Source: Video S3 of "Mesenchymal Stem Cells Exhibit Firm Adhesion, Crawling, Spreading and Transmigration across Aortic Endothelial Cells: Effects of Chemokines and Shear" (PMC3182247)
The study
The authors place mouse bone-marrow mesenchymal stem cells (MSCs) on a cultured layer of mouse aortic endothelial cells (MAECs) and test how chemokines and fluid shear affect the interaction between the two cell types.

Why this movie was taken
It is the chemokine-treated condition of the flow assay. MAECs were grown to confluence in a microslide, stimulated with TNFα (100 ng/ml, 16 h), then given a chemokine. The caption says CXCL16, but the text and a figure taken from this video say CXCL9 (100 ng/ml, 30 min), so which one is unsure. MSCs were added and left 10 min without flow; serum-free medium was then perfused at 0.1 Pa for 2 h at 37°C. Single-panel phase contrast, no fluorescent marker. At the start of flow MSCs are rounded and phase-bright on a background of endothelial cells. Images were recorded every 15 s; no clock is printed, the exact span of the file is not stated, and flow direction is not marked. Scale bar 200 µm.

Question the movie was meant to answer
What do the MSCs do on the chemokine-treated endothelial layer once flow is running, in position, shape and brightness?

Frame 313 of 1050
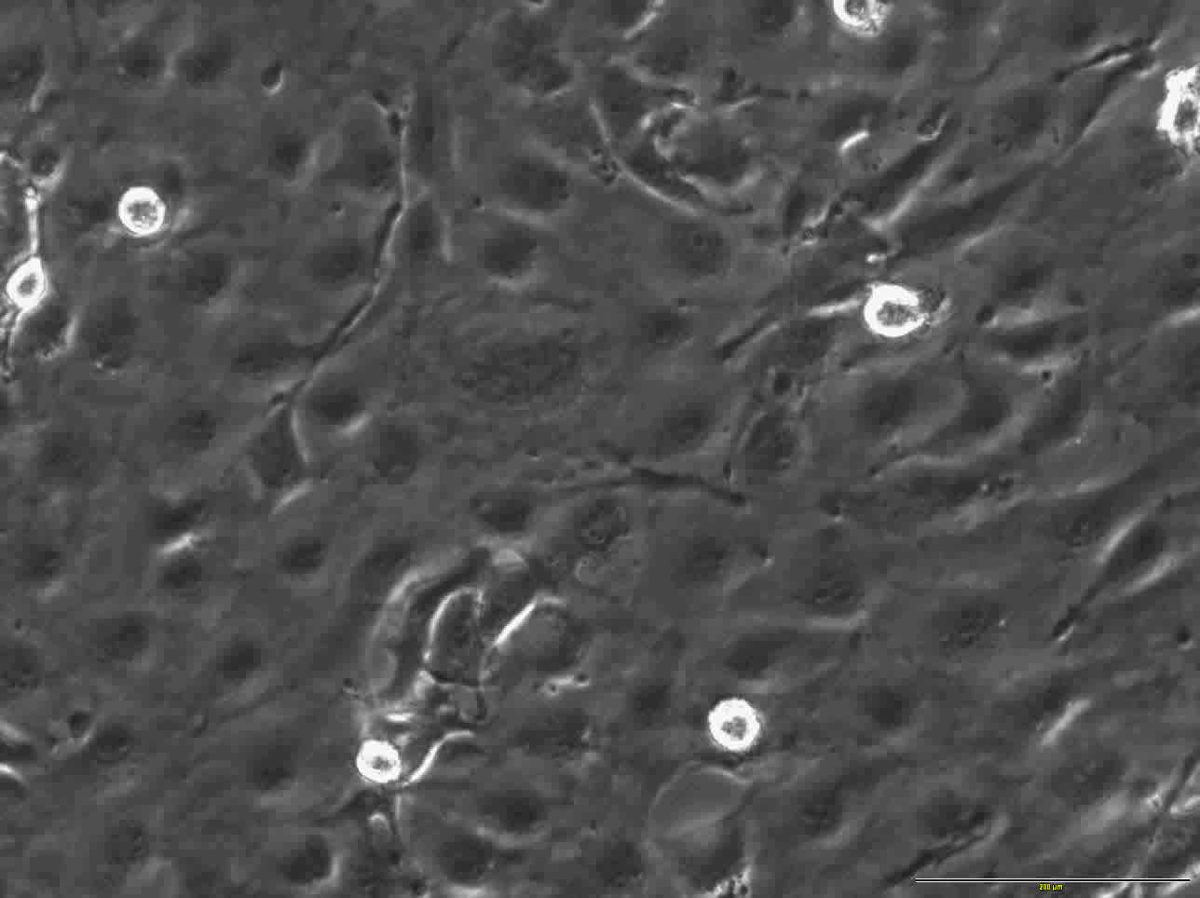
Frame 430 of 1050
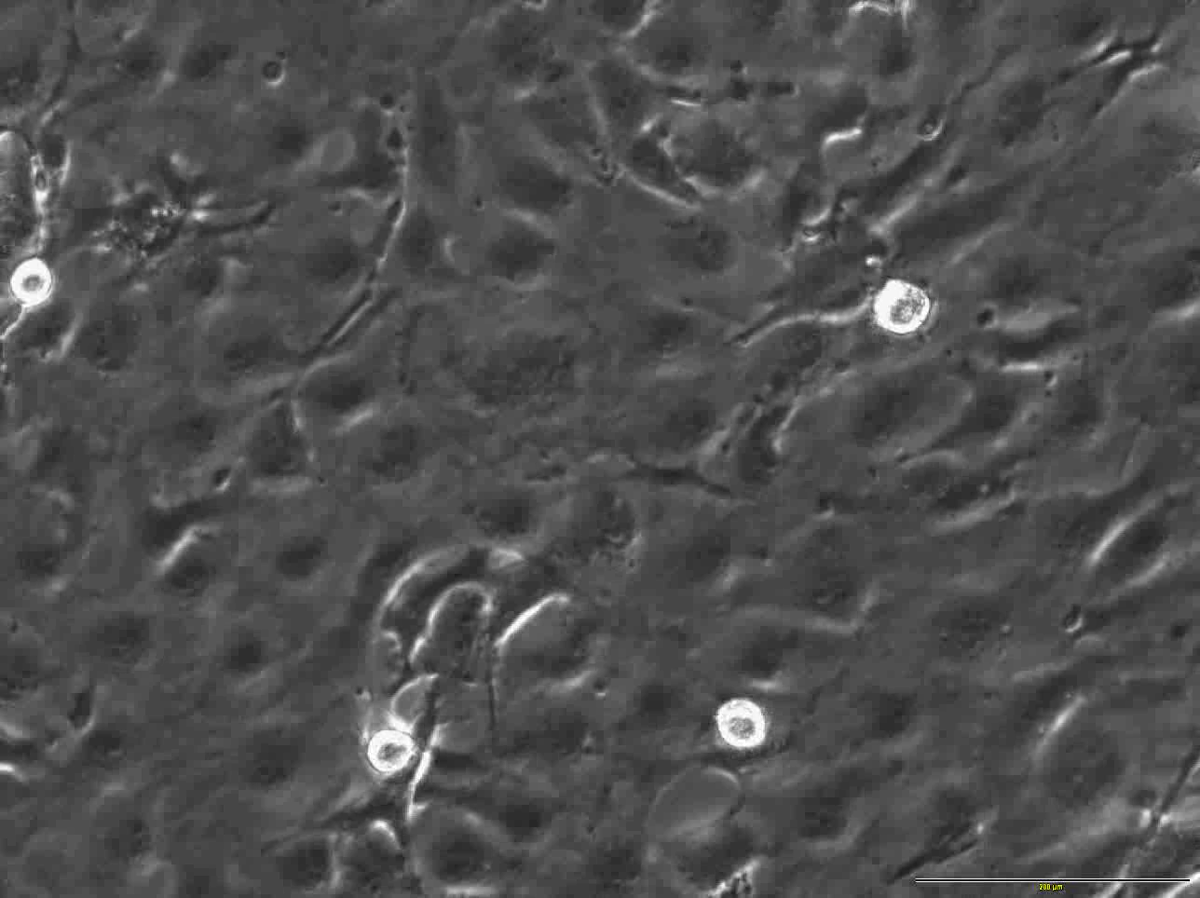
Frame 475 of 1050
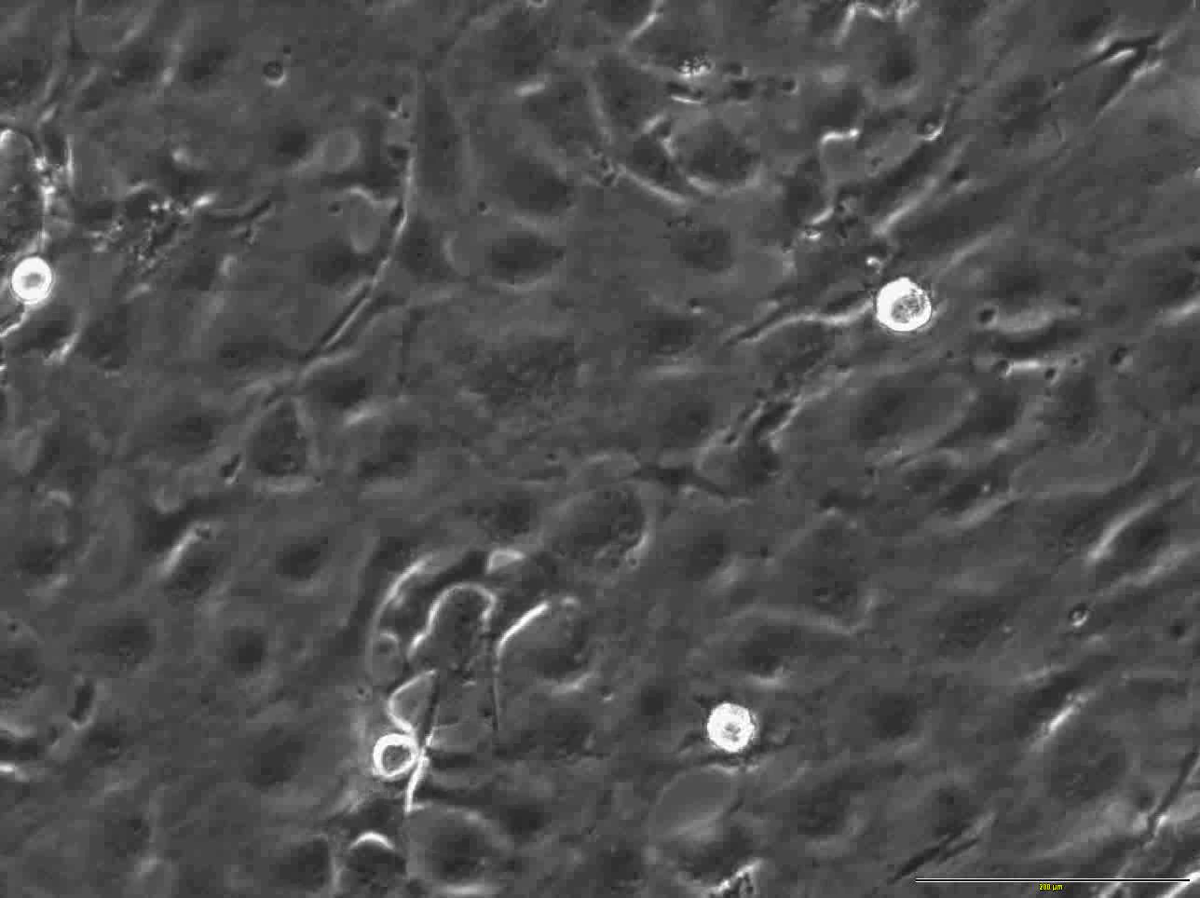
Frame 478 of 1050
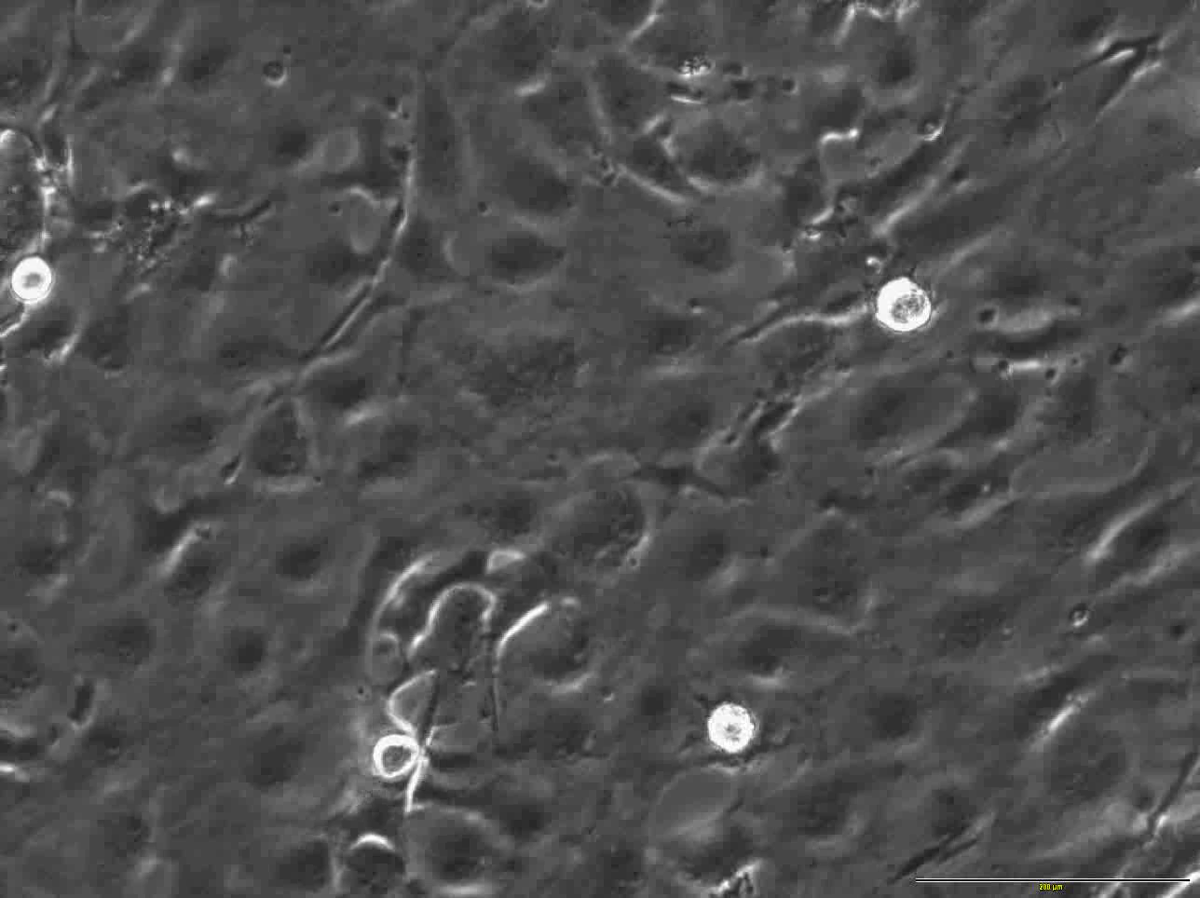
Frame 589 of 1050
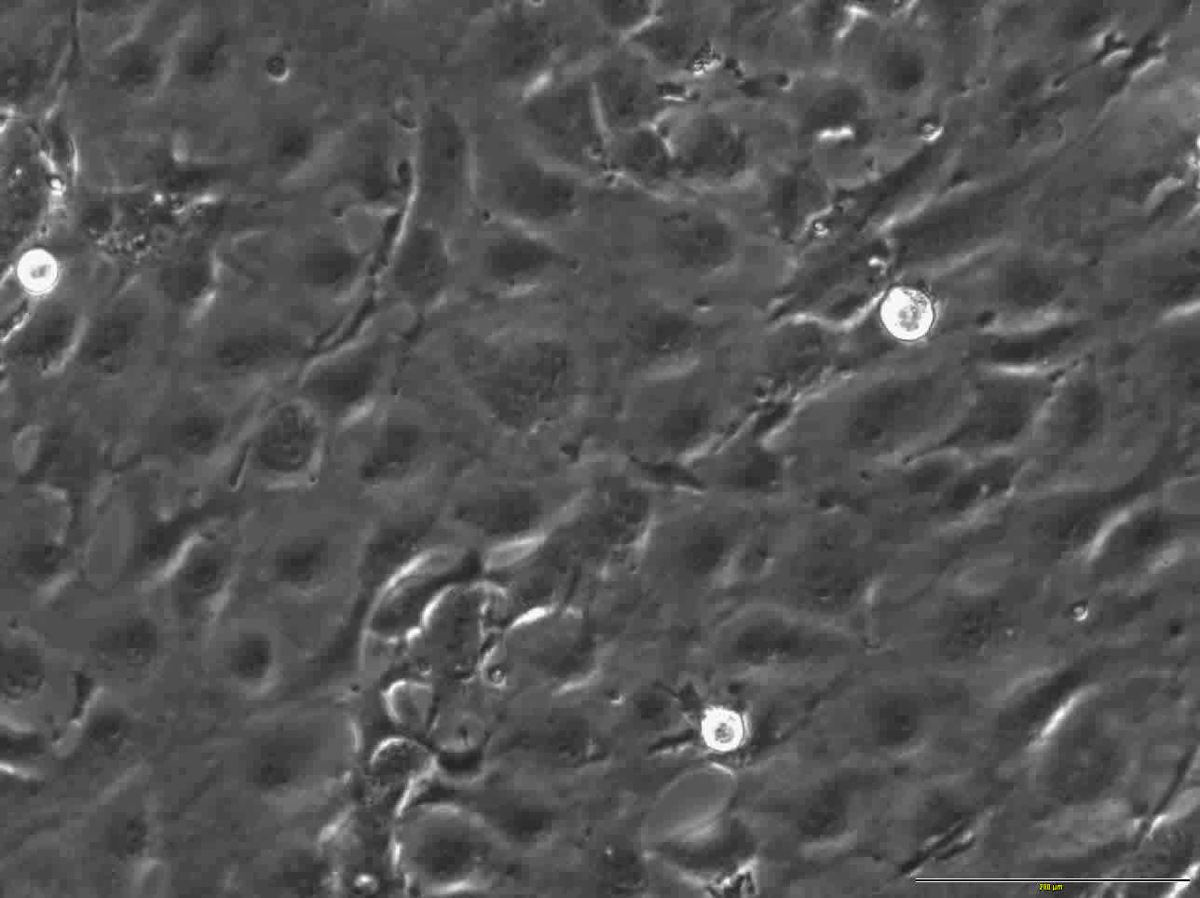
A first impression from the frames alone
The MSC passes through a smooth, thin-walled ring joined to the ridges before sinking. Between about frames 430 and 509 the thick halo becomes a narrow bright loop with an even grey interior. The loop meets two bright ridges at one crossing point. By frame 539 it has opened, leaving granular material under an arc. The lone lower MSC does not pass through this shape, since it breaks into a crescent with ruffles. Inference: the loop could be an endothelial margin or pore lip around the MSC, with the crossing point a shared junction. A simpler reading is the optical edge of a dome-shaped cell losing height.

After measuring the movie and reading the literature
Bright loop is probably a flattening cell's halo
As a stem cell settles into a layer of blood-vessel lining cells, its bright outline thins to a loop and then opens; several other stem cells do something similar, so this is most simply the cell's own optical halo fading as it flattens, although unlabelled images cannot show which cell owns the edges left behind.

The tests that would settle who owns the loop cannot be run on these files: there are no junction or actin labels, no z-stack, and no MSCs spreading on bare plastic. The systematic test that could be run was mixed and went partly against my own first reading.

The loop is real in the one cell named. A rounded cell in phase contrast wears a bright halo because it is tall; here the ring stays closed to frame 507 while its hole grows from 8.5 to about 20 µm and its width falls from about 9-10 to 3.6 µm. The interior is granular until late. Drift is under a pixel, and a brightness step at frame 479 comes after the ring had formed.

If the loop were a lasting lip, it should become the edge left behind. At 225° it does not: the halo is gone by frame 521, and a separate outer line persists. But over 24 sectors the surviving edge was separate in only 4, continuous with the loop in 9, and otherwise lost, absent or still bright. Five other cells gave 3, 1, 0, 0 and 0 separate sectors, and rounded control cells show an outer line in 0-4 sectors. So a distinct rim is not a general feature, and it may be a fringe or a neighbouring ridge. The tracer can also jump between close lines: at 270° it disagrees with the peak table.

The setting is less special than it looked. The ridge had appeared while the first neighbour flattened, frames 251-301. A closed ring with a hole of about 15 µm or more preceded opening in 4 of 6 cells measured, one of them in S2 without added chemokine. The lone MSC also forms a ring, with a hole of 11.9 µm, before ruffling, and ends beside a bright line (Fig 3). S1 offers no suitable cell.

The paper reports MSCs spreading and becoming phase-dark, and Fig 1F shows a thinned ring; no loop or edge is discussed in what I read. Figs 5 and 6 concern transwells. MSC flattening and integration into endothelium is known (PMC6202827), and labelled melanoma cells intercalate at junctions (PMC4266671).

Seen: ring thinning, opening and lasting edges. Inferred: loss of height. Untested: ownership and mechanism. I favour halo loss during spreading (about 65%) over an endothelial margin forming part of the loop (about 20%). The finding is mostly ordinary and I score it low.

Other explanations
1. Loop, or part of it, is an endothelial margin or pore lip (about 20%). For: lasting edge continuous with the wall in 9 of 24 sectors, lower wall moves outward as one line, 10 to 28 µm; in S2 one side becomes a lasting edge. Against: wall and lasting line separate in 4 of 24 sectors; similar rings in cells without this crossing.
2. Two modes of entry, smooth ring versus ruffled spreading (about 10%). For: hole 15-20 µm in 4 of 6 cells, 11.9 in the lone cell. Against: the lone cell also passes through a ring and ends beside a bright edge; n = 1 for the second mode.
3. The outer line is a phase fringe, a neighbouring ridge or the MSC's own edge (about 60% as identity of that line). For: rounded control MSCs show one in up to 4 of 24 sectors. Against a pure fringe: at 225° it outlives the halo by about 80 frames.
4. Focus, brightness or splice artefact (<3%): a check.
5. Death or detachment (<5%): a bounded dark cell persists to frame 1047.

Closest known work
Nearest opened: PMC3182247 (source): same movie and same bright-to-dark spreading; does not describe ring or edges. Next, PMC6202827 (Guo 2018, opened at passages): MSCs flatten on, integrate into and go beneath HUVEC layers by confocal; same process, no phase ring stage in the passages read. PMC4266671 (Onken 2014, opened at passages): uveal melanoma cells open endothelial junctions, flatten and intercalate, with labels showing which cell is which; different cell, no mention of flow in the passages read. PMC6433661 (2019, opened at passages): electron microscopy of tumour cells intercalating between or covered by endothelial cells; no MSCs. Teo 2012 and Matsushita 2011 were seen only as references in PMC6202827 and not found by search: leads, not tests. Left as new: only a description of the thin-ring stage and lasting bright edges in unlabelled phase contrast, with no shown mechanism.

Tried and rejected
Rejected: my first claim that a rim distinct from the halo generally forms before halo loss. Systematic tracing found separate lines in 4, 3, 1, 0, 0 and 0 of 24 sectors in six cells, near the 0-4 of up to 24 seen around rounded controls. One intended control, the right-hand round MSC in S3, gave no body at the seed used at all three frames, so it contributes nothing. The S2 mid trace ended with the wall still bright in 10 sectors, the first neighbour likewise in 10, so those are incomplete. The first-neighbour trace is also confounded by the second MSC moving in. Circle fitting failed before frame 411. First threshold tracking locked on ridges after opening and had misplaced seeds; redone in checks. Threshold wall thickness (15.6 to 9.9 µm) includes ridge. No bare-plastic or labelled movie exists here.

